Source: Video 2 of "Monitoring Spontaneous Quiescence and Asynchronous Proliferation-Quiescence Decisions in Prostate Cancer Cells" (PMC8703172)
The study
The authors use live imaging of fluorescent cell cycle reporters to follow how single untransformed and prostate cancer cells choose between proliferating and resting (quiescence, G0).

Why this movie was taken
It is part of the basic description of the reporters, probably in unsynchronised mouse NIH/3T3 fibroblasts; the file has no descriptive caption, so the cell line and serum level (probably full serum) are inferred from the text. The cells stably express mVenus-p27K-, a Cdk-binding-defective p27 fusion designed to mark G0, and mCherry-hCdt1(30/120), a FUCCI reporter of G0/G1. By design, both together indicate G0, mCherry alone G1, and neither S/G2/M. Green is presumably mVenus, red mCherry and yellow/orange their overlap, laid over a grey transmitted-light image. Single panel, 69 frames, about 20 min apart by the printed clock, for about 22 h 40 min. Scale bar 40 µm.

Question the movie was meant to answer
How do the two reporter signals change over time in individual cells, including before and after division?

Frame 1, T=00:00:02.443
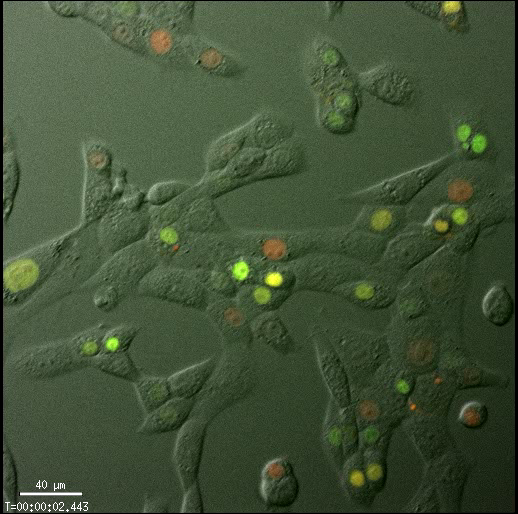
These fibroblasts are asynchronous, so one field holds cells at many points of the choice between resting and dividing again. Each cell reads out that choice through the stability of two nuclear proteins. From other work, p27 is destroyed as cells leave quiescence and pass through G1, via KPC and then SCF-Skp2; because mVenus-p27K- cannot bind Cdks, it should report this turnover without itself arresting the cell. The mCherry-Cdt1 fragment builds up in G0/G1 and is degraded by SCF-Skp2 once S phase begins. The movie will test in what order the two signals rise and fall around division.

All combinations are already present. Some nuclei carry both reporters, the designed G0 signature, including a close pair in the lower part of the field. Several larger, spread nuclei hold mCherry alone, fitting G1 cells that have cleared p27K-. Many cells show neither, as expected in S/G2/M, though weak expression could look the same.

Other nuclei are mostly mVenus, a state outside the simple scheme. Newborn cells could look like this if p27K- accumulates before mCherry-Cdt1, whose fluorophore also matures more slowly. The brightest mVenus pair, however, has a small extra nuclear body beside its two nuclei, so it may be one abnormal, binucleate and micronucleated cell. One frame cannot establish ancestry or distinguish brief post-mitotic p27K- from lasting quiescence.

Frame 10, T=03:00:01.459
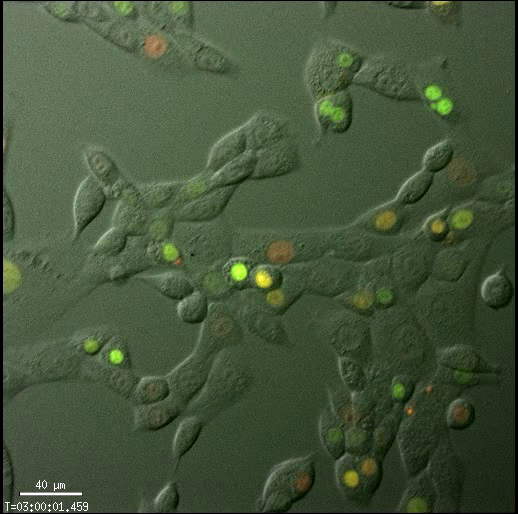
Several cells are moving from the double-positive state towards G1 by losing mVenus-p27K- before mCherry-Cdt1. In the spread cell below the right-hand dividing one, and in another to its lower left, an even mix of reporters tilts towards mCherry; beside the bright central pair, one nucleus loses about half its mVenus in three hours but only a fifth of its mCherry. This fits p27 proteolysis, probably begun by KPC, ahead of Cdt1 destruction. The close pair low in the field diverges: one nucleus shifts towards mCherry while its neighbour keeps both, so neighbours need not leave together.

Further along, some mCherry-only nuclei fade. The elongated cell near the upper edge is dark by two hours, probably because SCF-Skp2 is degrading the Cdt1 fragment at S-phase entry.

Cells with neither reporter are the ones that divide, as expected for S/G2/M. Five do so between about two and three hours: one in the lower-right column, one in the right-hand branch, one in the lower-left strand and two at the left end of the central cluster. Their daughters are still dark, so neither signal returns immediately.

The bright mVenus pair gains no appreciable mCherry in three hours, so slow fluorophore maturation after a recent division is unlikely to explain it.

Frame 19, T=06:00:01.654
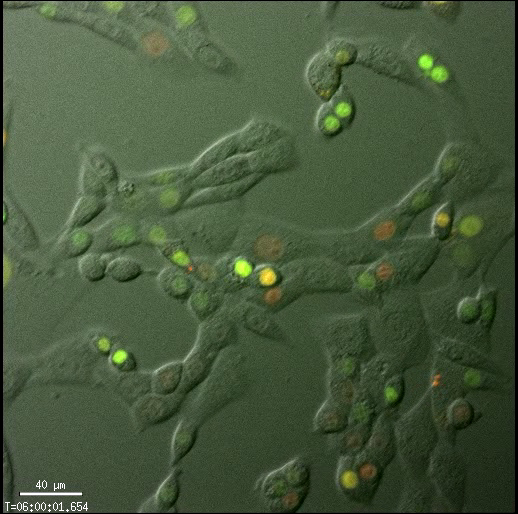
Newborn cells rebuild p27K- before much Cdt1. The right-hand-branch daughters, dark at three hours, show faint nuclear mVenus by about 4 h 20 min and both carry it at six hours, with at most faint mCherry. The other cells born by three hours do the same: the two central-left daughters gain mVenus by about 5 h, and the upper-left pair by about 4 h, nearly without mCherry. A rounded cell near the right edge divides by 4 h 20 min, and its daughters gain weak mVenus within about 80 minutes. Two more dark cells divide at left, near 3 h 40 min and 5 h 20 min; the second pair is still dark. After mitosis APC/C-Cdh1 is known to destroy Skp2, the F-box protein that targets p27 [PMC2635356], which would stabilise both reporters; mCherry's slower maturation and weaker detection probably add to its lag. So weak mVenus alone can be an early post-mitotic state, not yet evidence of quiescence.

The reverse order continues in older cells: the spread cell beside the right-hand daughters loses most of its mVenus and becomes nearly pure mCherry, as does the nucleus beside the bright central pair. A larger mCherry-only nucleus just above the daughters fades out, consistent with S-phase entry.

The bright mVenus pair and a smaller abutting pair nearby still show mVenus with little mCherry.

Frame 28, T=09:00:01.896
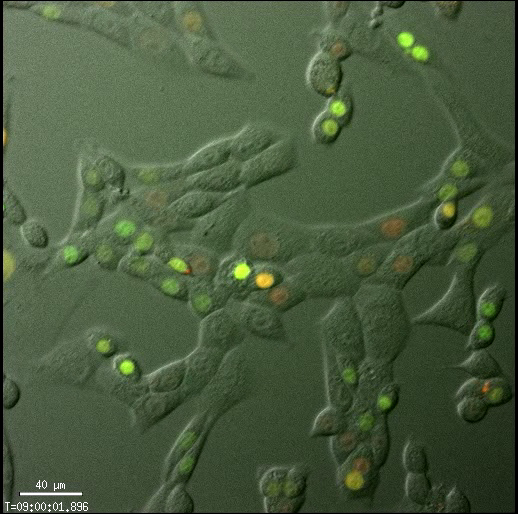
Cells here lose p27K- while Cdt1 stays stable, which uncovers the G1 state. The spread cell below the upper-left group goes from mostly mVenus at six hours, through a mix near 7 h 20 min, to weak mCherry alone by nine. mCherry hardly brightens, so p27K- loss, not a burst of Cdt1 synthesis, explains the switch. The top nucleus of the upper group makes the same change by about eight hours, and a cell at the upper edge is partway through it. In the cluster below the gap, faint mCherry nuclei fade to dark, fitting S-phase entry.

Newborn cells run the other way. The left daughters, born near 5 h 20 min, gain faint mVenus by about eight hours; the right-edge daughters brighten, still without obvious mCherry over four hours after division. Slow mCherry maturation alone seems an unlikely cause, so Cdt1 build-up is probably slow or below detection.

Two more reporter-dark cells divide at about 8 h 40 min, one low on the right after rounding at 8 h, the other at the left edge; their daughters are dark at nine. The abutting pair below the upper group keeps strong mVenus, although the lower cell has begun to dim by nine hours.

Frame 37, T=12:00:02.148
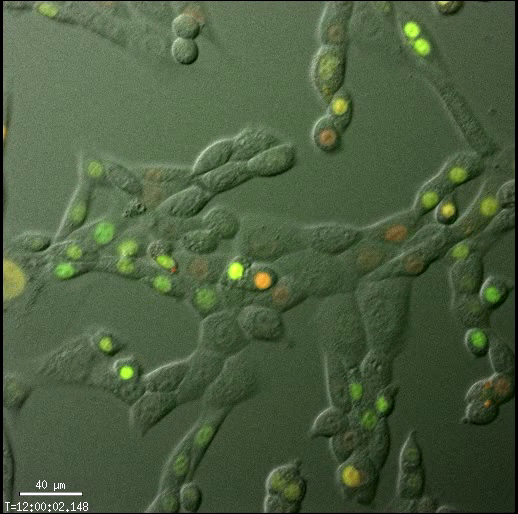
P27K- clearance is releasing even long-held cells toward G1, and not in step. In the abutting pair below the upper group, mVenus-high since early in the movie, the lower cell loses about three quarters of its mVenus between 8 and 11 h and is mostly mCherry, while the upper one is still mixed at twelve. The lower cell's mCherry signal stays level as mVenus falls, so p27K- proteolysis is the likely cause, though some Cdt1 rise hidden by mVenus overlap cannot be excluded. A weak cell in the upper left makes the same switch. The bright pair nearby keeps strong mVenus but is gaining mCherry, so it is becoming double-positive. The large mCherry nucleus right of centre fades, as expected at S-phase entry.

Three reporter-dark cells divide: one at right by 9 h 40 min, one in the central cluster by 10 h 40 min and one at the upper edge by 11 h 40 min. The upper-edge mother is the cell whose mCherry faded by two hours, so Cdt1 loss preceded mitosis by nearly ten hours. That supports reading the fading as S-phase entry.

The low-right daughters born near 8 h 40 min now show faint mVenus, while the right-edge daughters remain nearly pure mVenus after seven hours, so p27K- can long precede clear Cdt1.

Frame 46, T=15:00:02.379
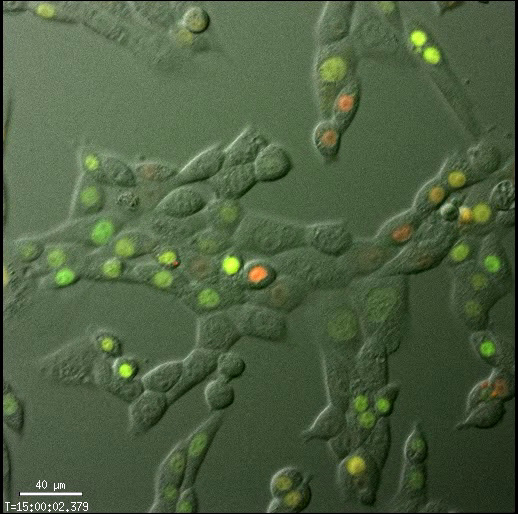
Cells are still leaving the mVenus-high state one by one, and the daughters followed since birth are now among them. The two right-hand-branch neighbours, born near 2 h 20 min, have accumulated both reporters and begin to lose mVenus at 14–15 h, the lower one further. So p27K- built after mitosis lasted about twelve hours before it started to fall. In the abutting pair, the upper cell is mostly mCherry by about 14 h, some three hours after its partner, so clearance is probably timed within each cell.

The central daughters born near 10 h 40 min gain faint mVenus from about 12 h 20 min, one ahead of the other. The upper-edge daughters differ: both reporters appear together from about 14 h. Dark cells divide at right near 13 h 40 min and below the central cluster by 15 h, giving dark daughters.

Two large, spread cells below the gap gain mVenus from about 13 and 14 h without dividing. They have been in view since the start, and the right one lost weak mCherry by two hours, so neither is newborn. Possibly they left S/G2 without mitosis, with Cdh1 activation stabilising p27K-. The large granular cell above the abutting pair likewise gains both reporters undivided. So mVenus return cannot be assumed to mark a recent division.

Beside the right-hand branch, a compact double-positive cell breaks up from 14 h 40 min, probably dying.

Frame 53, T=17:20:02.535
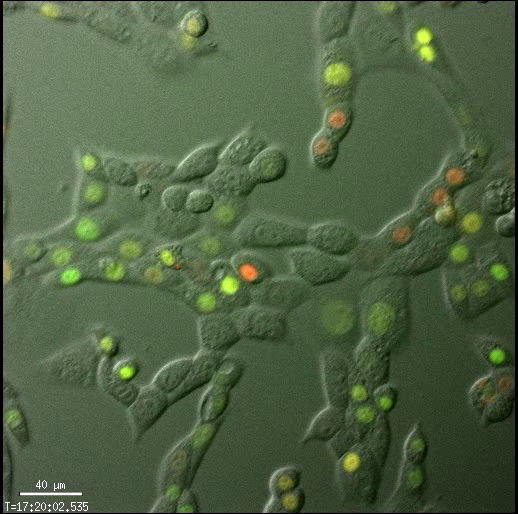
The cells are completing the p27K- loss that leaves Cdt1 alone. Both right-hand-branch daughters, still mixed at 15 h, are now mostly mCherry, and the lower one led; mVenus has fallen by half or more while mCherry stays high, about fifteen hours after their birth. Other cells born in the first three hours follow. One central-left daughter goes from mostly mVenus to a dim mix by about 17 h, while its sister keeps mVenus, and one lower-left-strand daughter turns weakly mCherry. Because mCherry stays faint in these last two, falling p27K- explains the switch better than a rise in Cdt1. Downstream, a weak mCherry nucleus below the bright central pair fades to dark some ten hours after losing mVenus, fitting S-phase entry.

A reporter-dark cell in the upper-left cluster rounds by 16 h 40 min and divides by 17 h 20 min into dark daughters. Of the daughters born by 15 h, at least the lower now shows faint mVenus, a return within roughly two hours; those born near 13 h 40 min also show it.

The two large cells below the gap keep gaining mVenus without dividing, so this is sustained p27K- accumulation. The large nucleus above the abutting pair brightens in both reporters, and the bright upper-right pair is now clearly double-positive.

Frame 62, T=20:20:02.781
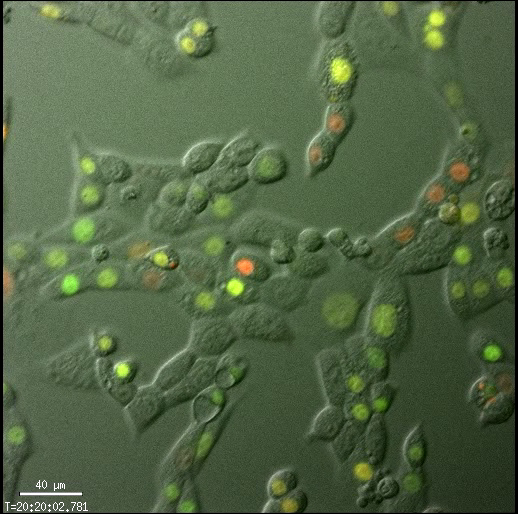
Cells at opposite ends of the cycle change p27K- in opposite directions. The central-left daughter that was a dim mix at 17 h is mostly weak mCherry by about 18 h, and a neighbour just above it makes the same switch roughly two hours later. Its mCherry barely rises, again pointing to p27K- degradation. A faint mCherry nucleus in the upper-left cluster fades out, consistent with S-phase entry.

After mitosis, the daughters seen in that cluster at 17 h 20 min gain faint mVenus by about 19 h 20 min, a return within some two hours. Two adjoining reporter-dark cells above the gap round and divide, one by about 19 h 20 min, the other, with much blebbing, by about 20 h; their small daughters are mostly dark.

The two large cells below the gap have now built p27K- for six to seven hours without dividing, the right one most strongly and with some mCherry. The nucleus above the abutting pair brightens sharply in both reporters as it becomes more compact, so concentration may add to true accumulation. Two dark cells bleb into lobes, one at the right edge from about 17 h 40 min and one near the lower edge from about 19 h. Both are probably dying, though a disordered division is possible at the lower edge.

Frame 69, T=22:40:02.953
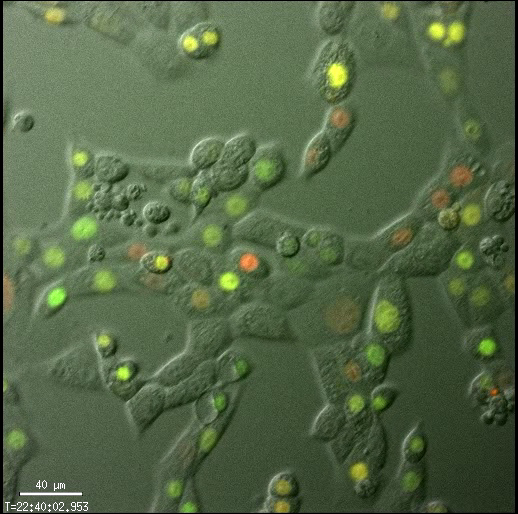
Long-held p27K- is still being cleared cell by cell. Of the two large cells below the gap, the left one, after about eight hours of mVenus, loses it between about 21 and 22 h 40 min, exposing dull mCherry, while its neighbour keeps brightening. Its prolonged mVenus signal was therefore reversible. The second central-left daughter, born near 3 h, now loses mVenus from about 21 h, some four hours after its sister, and a cell in the column, probably born near 2 h, switches similarly. mCherry gains little, again favouring p27K- proteolysis over Cdt1 synthesis. Yet the upper-left sisters born near 2 h 40 min and at least one right-edge daughter still hold strong mVenus, so the post-mitotic p27K- period varies widely.

Newborn cells above the gap, dark at 20 h, show faint mVenus about two hours after division. A reporter-dark cell in the upper-left cluster contracts and blebs by 21 h 20 min, and fragments spread nearby, probably apoptosis. The lower-edge cell shrinks to a remnant, making death likelier than division.

The bright upper-right pair ends with both reporters. Across the movie, p27K- returns first after most divisions, or together with Cdt1 in some, and is lost before Cdt1; duration, not mVenus alone, separates transient passage from rest.

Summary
These asynchronous fibroblasts display each cell's choice between rest and division through two degradable nuclear proteins. Other work shows p27 is destroyed during quiescence exit and G1, and the Cdt1 fragment by SCF-Skp2 at S-phase entry. At least seventeen reporter-dark cells divided, eight of them in the first 5 h 20 min and the last near 20 h. Their daughters were initially dark, then usually regained mVenus-p27K- within about one to three hours, probably because APC/C-Cdh1 removes Skp2. Daughters born by about 4 h kept p27K- long: the right-branch pair cleared it after about 14–15 h, one central-left sister after about 15 h and the other after about 19 h, while the upper-left sisters still held it after 20 h. Older cells also lost p27K- first, leaving mCherry-Cdt1, such as the abutting pair at about 11 and 14 h. Some mCherry nuclei then faded, fitting S-phase entry. One nucleus of the lower pair held both reporters throughout; the bright upper-right pair stayed mVenus-high and gained mCherry, clearly by 12–13 h. Several cells appeared to die, one of them double-positive at about 14 h 40 min.

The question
Largely answered, in overlapping pieces. Before division, cells show neither reporter. After it, daughters begin dark. p27K- then appears first in most, with Cdt1 faint or delayed by hours; in the upper-edge daughters born near 11 h 40 min both appear together from about 14 h. On the way toward S phase, p27K- goes before Cdt1. The right-branch sisters show division, dark, mVenus, both and then mCherry alone within 16 h. A nucleus beside the bright central pair goes from both, to mCherry by 6 h, to dark by about 16 h. An upper-edge cell loses mCherry by 2 h and divides at 11 h 40 min. No single cell was followed from birth to its next division. Overlap of the two signals or unequal detection could affect apparent onset, and without an independent marker double-positive cells are not proven quiescent.

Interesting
First, two large cells below the gap gained mVenus from about 13–14 h without dividing, and one later switched to dull mCherry. Both were in view from the start and the right one lost mCherry by 2 h, so they are not newborn. Their nuclei are among the largest in the field, so they may have left G2 without mitosis, a route known in DNA-damaged human cells [PMC12316910]. The gain is clear, the cause uncertain; a geminin or DNA-content reporter would tell. A large granular cell in the upper group behaves alike.

Second, p27K- loss need not bring prompt S phase. The right-branch spread cell stayed mCherry-only from about 6 h to the end, and the abutting pair for at least eight hours. This could be a long G1 or a second pause. A CDK2 sensor with EdU would test it.

Third, the upper-right pair moved together, with a small nuclear body beside its nuclei, and gained mCherry after hours of mVenus. It may be a binucleate, micronucleated cell resting after failed division; tentative. Membrane and DNA labels and p53/p21 staining would test this.

